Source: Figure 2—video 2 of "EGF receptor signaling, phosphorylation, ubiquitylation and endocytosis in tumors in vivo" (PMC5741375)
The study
The authors gene-edited human oral squamous carcinoma cells (HSC3) so that part of their own EGF receptor (EGFR) carries GFP, grew them as tumours in athymic nude mice, and compared the receptor's location, activity and uptake in tumours with the same cells in culture.

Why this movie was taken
It is part of the basic description of the receptor in living tumours. A flank tumour under the skin was exposed in an anaesthetised mouse and filmed with a multiphoton microscope (25x water-immersion objective, 800 nm excitation). Green is EGFR-GFP, the only marker described for this movie; no labelled EGF is mentioned here. Single panel. The printed clock runs from about 1.6 s to 5 min 1.6 s. The caption gives one image every 5 s, the methods 1/4 frame per second. No scale bar is visible in the supplied frames. The tumour was held to limit motion from heartbeat and breathing.

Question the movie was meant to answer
Where is EGFR-GFP in tumour cells in the living animal, and does its distribution change over five minutes?

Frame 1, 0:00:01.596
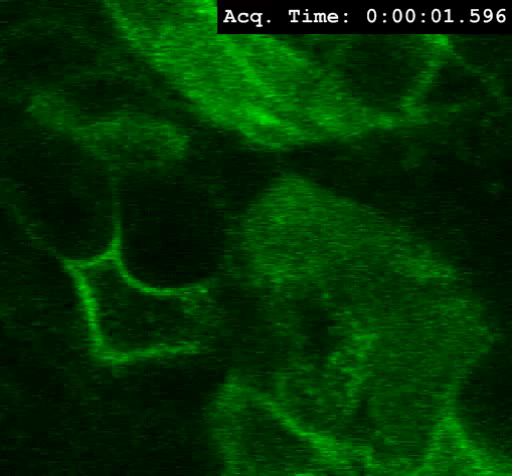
These HSC3 carcinoma cells carry GFP on part of their own EGFR, so the signal reports receptor near its natural abundance, in a tumour with a live blood supply. EGFR normally waits in the plasma membrane. From work in culture, ligand makes it dimerise and phosphorylate its tail, which recruits Grb2 and the ubiquitin ligase Cbl; abundant ligand can move much of it into endosomes within minutes, for recycling or degradation. No EGF addition is described here, so the movie probes the balance the tumour sets with whatever ligand it has, estimated for such tumours at only 30 to 100 pM (PMC5754200).

At the start, much of the receptor appears to be at the cell surface. EGFR-GFP draws thin, continuous borders along three sides of a small angular cell, and fades to a hazy band on the side facing the large cell, probably a tilted membrane; the interior is dim, with only faint grain. Such borders may combine two apposed membranes. The broad, even sheets in the larger cells are probably membrane caught face-on or obliquely by the optical section, although cytoplasmic signal could contribute. One large cell also holds a patchy, granular internal signal, perhaps endosomes or receptor in the secretory pathway; a single frame cannot tell. The dark gap between cell groups could be matrix, host stroma or cells with little EGFR-GFP.

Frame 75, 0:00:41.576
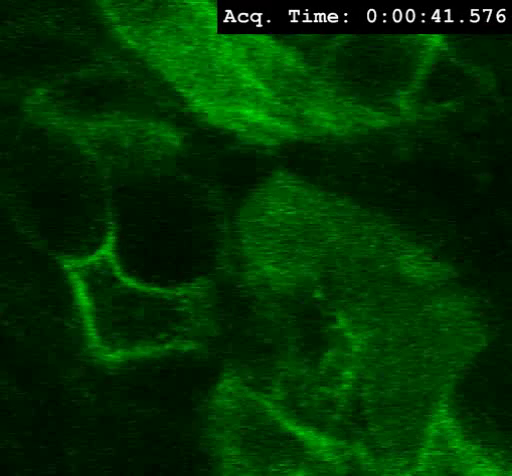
The tumour cells keep much of their EGFR at the surface over these 40 seconds. The small angular cell retains EGFR-GFP borders on three sides of a dim interior, with no clear loss of border signal or build-up of bright internal spots. That argues against a fast, synchronous wave of uptake, but not against slow turnover: balanced endocytosis and recycling would leave the border looking the same, and even ligand-driven uptake in culture takes minutes.

The granular pool in the large cell persists beside the same dark pocket, so it is a real internal compartment rather than noise. Its pattern is largely kept from one image to the next but is partly remodelled over the whole interval: a branched strand seen at about 0:12 loosens into grains and is branched again by 0:41. Mobile endosomes could do this, as could Golgi tubules. The cells also drift together by about 1% of the field width, but a neighbouring border keeps its form once this shared drift is allowed for, so sideways motion alone does not explain the pool's change.

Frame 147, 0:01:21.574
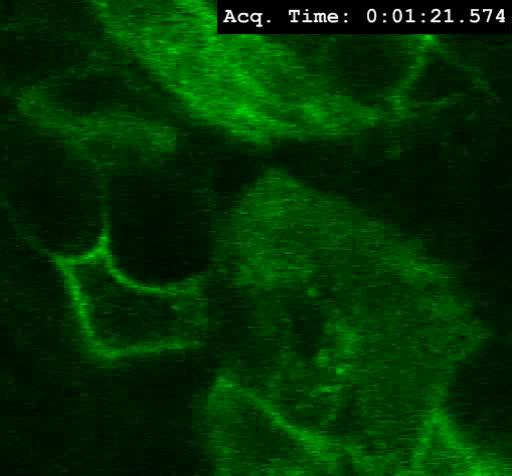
The tumour cells hold most of their visible EGFR distribution steady while one internal pool keeps reorganising. The small angular cell still has EGFR-GFP concentrated in its borders around a dim interior, so about 80 seconds into the movie there is still no sign of net receptor withdrawal from its surface.

In the large cell, the branched strand beside the dark pocket breaks up into patches and small bright grains. Much of the pattern survives from one image to the next, and the change adds up over tens of seconds, so most of these membranes shift slowly or pause rather than stream through. The pool stays in the same area, and a separate small spot above it remains in place throughout. A simple sideways shift of the tissue would carry all of these together, and the field as a whole has hardly changed apart from that shift, so the changing pattern strengthens the case for moving membranes, probably endosomes trafficking within a confined region. Slight local focus changes could still contribute, and Golgi-associated receptor remains possible. Nothing here shows whether these receptors came from the surface or are active.

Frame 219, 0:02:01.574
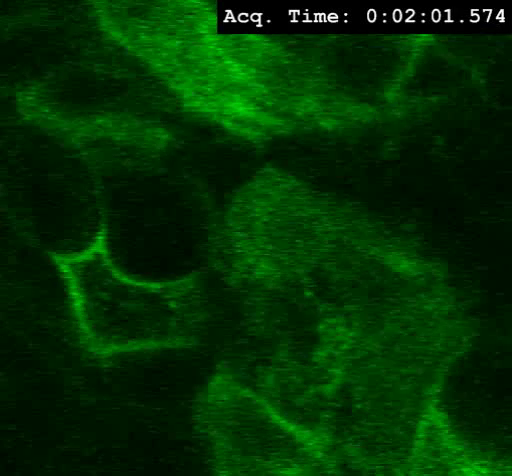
The tumour cells still hold a steady balance between surface and internal EGFR two minutes in. The small angular cell keeps its EGFR-GFP borders continuous. A faint spot inside it, beneath the curved border, recurs in roughly the same place over this interval, so its interior is not empty of receptor-bearing structures. It is probably an endosome, consistent with low-level traffic, but no growing population of spots appears.

In the large cell, the internal pool loses its few brightest grains and ends as a more even, mottled band along the same dark pocket. Its membranes may be dispersing or leaving the optical section; the whole group of cells also shifts slightly by the end, so focus may contribute. The pool's persistence in one place while its grains rearrange suggests a resident compartment. In many cultured cells, recycling endosomes and Golgi cluster around the microtubule-organising centre, which could explain this confinement, though neither is marked here.

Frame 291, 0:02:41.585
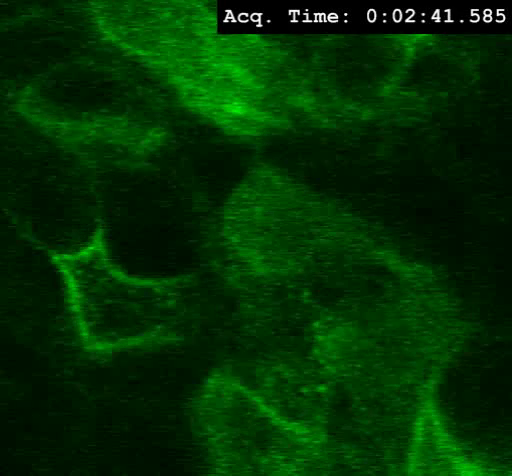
The large cell begins to show a different level of its interior. An oval area above the granular pool dims steadily, from about 80% to about 70% of the EGFR-GFP signal in the sheet beside it, and ends as a recognisable dark oval. The optical section is probably drifting slowly through the cell; the oval could be its nucleus coming into view, or a cell or space with little EGFR-GFP.

Against this shift, some internal membranes keep their place. The lone spot above the pool stays nearly fixed relative to the cell for the whole 40 seconds, as it has since early in the movie, so it is probably an endosome that is tethered or pausing. The pool changes from an open, looped mesh into a more compact patch edged by grains, and its lower tail thins to a few separate grains near the neighbouring cell's border. Clustering of tubules and vesicles could do this, but so could the moving section.

The small angular cell keeps its side and upper EGFR-GFP borders, with a few faint internal spots and no marked build-up. The hazy membrane on its side facing the large cell fades and its lower border shortens, without any fall along the outer side, which fits the shifting section better than receptor loss.

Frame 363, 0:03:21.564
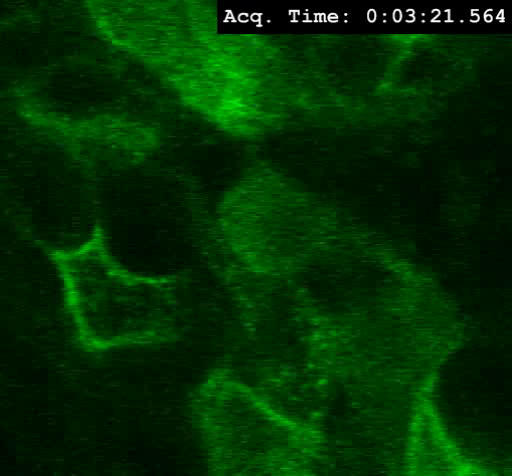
The large cell's internal EGFR pool stays in its place while its surroundings change: the dark oval above it deepens to about 63% of the neighbouring sheet's signal, and the dark pocket that had flanked the pool is no longer distinct. The section is therefore still moving through the cell. Within the pool, a column of grains recurs along one edge, blurs somewhat around the middle of the interval, and ends as a loose chain, with more grains scattered toward the neighbouring cell's border. Clustered endosomes moving, or passing in and out of the section, fit this better than steady dispersal, and the late grains need not be newly internalised receptor.

The lone spot above the pool dims to a faint streak within about 10 s and is not clearly recovered. After more than two minutes in one place, its loss as the oval opens beside it is better explained by the section leaving it than by a sudden departure. A grain at the pool's lower end now holds its place in image after image, at the tip of a dark slot, so it too is probably paused or tethered.

The small angular cell keeps its EGFR-GFP borders. Its internal spots are still faint, though slightly more numerous than at the start, so there is no sign of net receptor withdrawal past three minutes.

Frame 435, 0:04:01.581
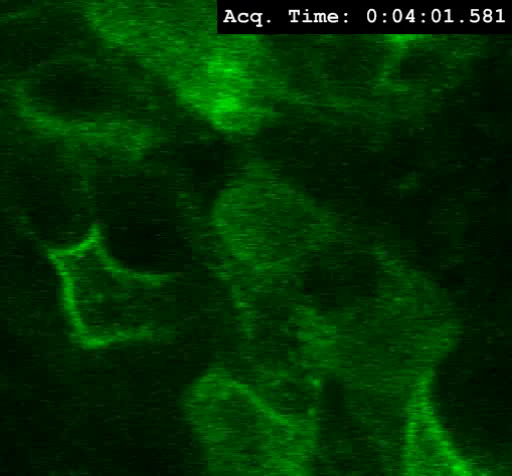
The large cell keeps its internal EGFR pool in one place for a fourth minute. The pool alternates between separate grains and a mottled patch, with no steady loss of grains. Endosomes may be clustering, but the optical section is also drifting: the dark oval above the pool deepens further, the cell's outer border beyond the oval turns from a crisp line into a diffuse edge, the dark slot below widens, and a faint spot appears in the dark area outside the cell from about 3:37 and recurs. I would not read any lost grain as degradation or recycling.

The grain at the slot's tip recurs in the same place through the interval and is still clear at the end, so it is probably a tethered or paused endosome. The oval without EGFR-GFP could be the nucleus, which would make the pool juxtanuclear; in unstimulated COS-7 cells, EGFR recycles through a Rab11-positive pericentriolar compartment (PMC4716840). The fading border beside it leaves another reading open, that the oval is an EGFR-poor cell or space.

The small angular cell's borders persist at steady strength, still without net uptake.

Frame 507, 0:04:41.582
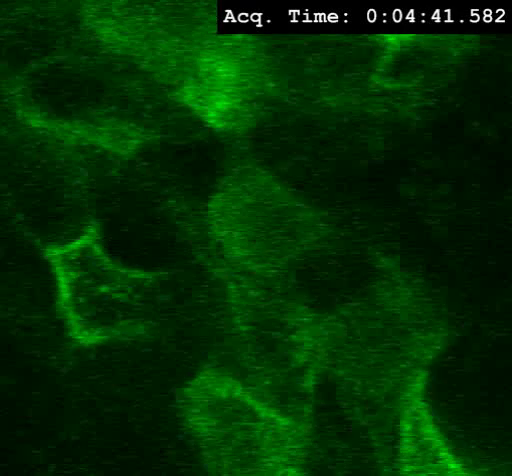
The small angular cell now shows more EGFR-bearing structures inside it, while its surface receptor persists. Faint grains beneath its curved border line up in a short, uneven row from about 4:11 and are distinct across the once dim interior by 4:41. About two thirds reappear in nearly the same place 5 s later, so they are real structures, probably endosomes and mostly slow or paused. They may be newly gathered or brought into view. The second is plausible because the lower border turns broader and patchier, the haze inside this cell and in its round, EGFR-poor neighbour has been rising together, and the whole group keeps shifting. The outer side border keeps its strength, so even if some receptor is being internalised, the visible surface pool is not clearly depleted.

The large cell keeps its mottled pool in place. The grain at the slot's tip holds its position until about 4:32, nearly two minutes after it became distinct, then gives way to a thin streak, so it was probably tethered or paused before leaving the section. The border between the dark oval and the gap outside keeps fading toward the oval's own level. The faint spot outside the cell recurs, then almost vanishes, again consistent with focus drift.

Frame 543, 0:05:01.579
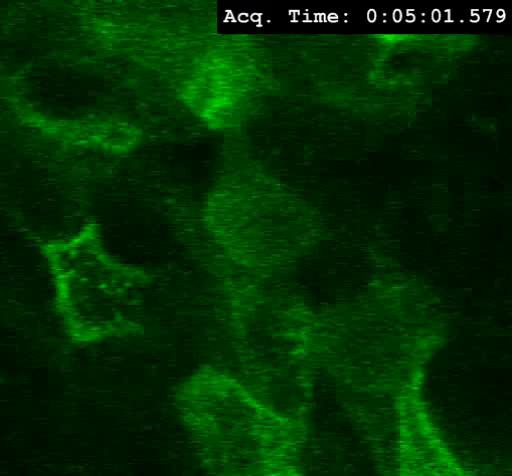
The small angular cell ends the movie with EGFR in many small internal structures as well as at its surface. Grains recur in all the images of this interval; they spread from the short row into scattered dots by 4:51, and by 5:01 also lie just inside the side border. They are probably endosomes. More than half, including the brightest, reappear in nearly the same place 5 s later, so many are slow or paused; none is seen leaving the membrane.

Other cells change too. The elongated cell beyond the small cell's round neighbour shows its tip as an outline around a dim centre, and the hook-like edge of the cell across the dark gap becomes a partial ring. In the large cell, the border that separated the dark oval from the gap fades to almost the oval's own level, so the oval now seems to open into the gap. That weakens the idea that it is a nucleus and suggests a space or EGFR-poor cell between two lobes, which may belong to different cells. A drifting optical section explains these changes better than simultaneous uptake, and probably exposes some of the grains. The pool becomes a comb-like cluster in the same place.

Over five minutes, surface EGFR persists alongside mobile internal pools. That fits ongoing trafficking without wholesale internalisation, but neither uptake rate nor receptor activity can be read from GFP alone.

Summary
EGFR normally waits at the plasma membrane; ligand binding can trigger phosphorylation, Cbl recruitment and endocytosis, followed by recycling or degradation. In this tumour, EGFR-GFP keeps a visible surface pool alongside internal structures for five minutes. The small angular cell's outer side border changes by only a few per cent. From 0:01 to about 4:01 its interior is mostly dim, with faint spots rising slowly from about one to four per image; from about 4:11 a row of grains appears, and about ten are visible at a time by the end. In the large cell, a granular pool stays in one place while its pattern is slowly remodelled over tens of seconds: a loose patch at 0:01, grains at 1:21, a compact patch at 2:41 and a cluster at 5:01. Individual grains can hold their place for two minutes. In the first 90 seconds, when the field otherwise hardly changes apart from shared drift, mobile endosomes or Golgi membranes explain the remodelling best. Later the optical section clearly moves: from about 1:41 a dark oval opens in the large cell, deepening to half the neighbouring sheet's signal, and other cells' outlines change. This probably exposes some of the small cell's late grains. Balanced uptake and recycling fits, but was not measured.

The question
The movie answers partly. It shows clearly where EGFR-GFP is: at cell borders (small angular cell, throughout), in broad sheets that could be obliquely cut membrane or cytoplasm, and in internal grains (large cell, 1:21; small cell, 5:01). It shows no wholesale loss of surface receptor over five minutes. This agrees with the published commentary on the study, which reports most EGFR at the surface, a minor fraction in early endosomes and low ligand occupancy (PMC5754200). Whether the distribution changes is less certain. The small cell's interior gains grains between 4:01 and 5:01, but the section was moving, as it also does in the companion recording, where sheets open into rings. With one plane, and no marker for membrane or endosomes, relocation cannot be separated from a new view, nor constitutive from ligand-driven uptake.

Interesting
1. The large cell's pool sits below an oval area poor in EGFR-GFP, seen from about 2:21. If that is the nucleus, the pool may be juxtanuclear recycling endosomes or Golgi. But the border between the oval and the outer gap fades almost completely by 5:01, so it may instead be a space or an EGFR-poor cell, with two tumour cells read as one. Sure of its position, unsure of its identity; test with nuclear, Rab11 and Golgi markers in a z-stack.

2. The small cell's border signal is uneven: strong where it curves against its upper neighbours and along its outer side, but without a crisp line toward the large cell, where a hazy band fades as the section moves. A tilted membrane fits best, though receptor polarity or doubled membranes at contacts could contribute. Low confidence in polarity; test with z-stacks and a general membrane label.

3. Small-cell grains become numerous late, while the large cell has a pool from the start. Cells might differ in endosomal load, perhaps through local ligand, or grains may simply lie at another depth. The parallel rise in haze inside the small cell and its EGFR-poor neighbour favours depth. Low confidence; test with motion-corrected volumes, phospho-EGFR staining and blocking ligand or kinase activity.

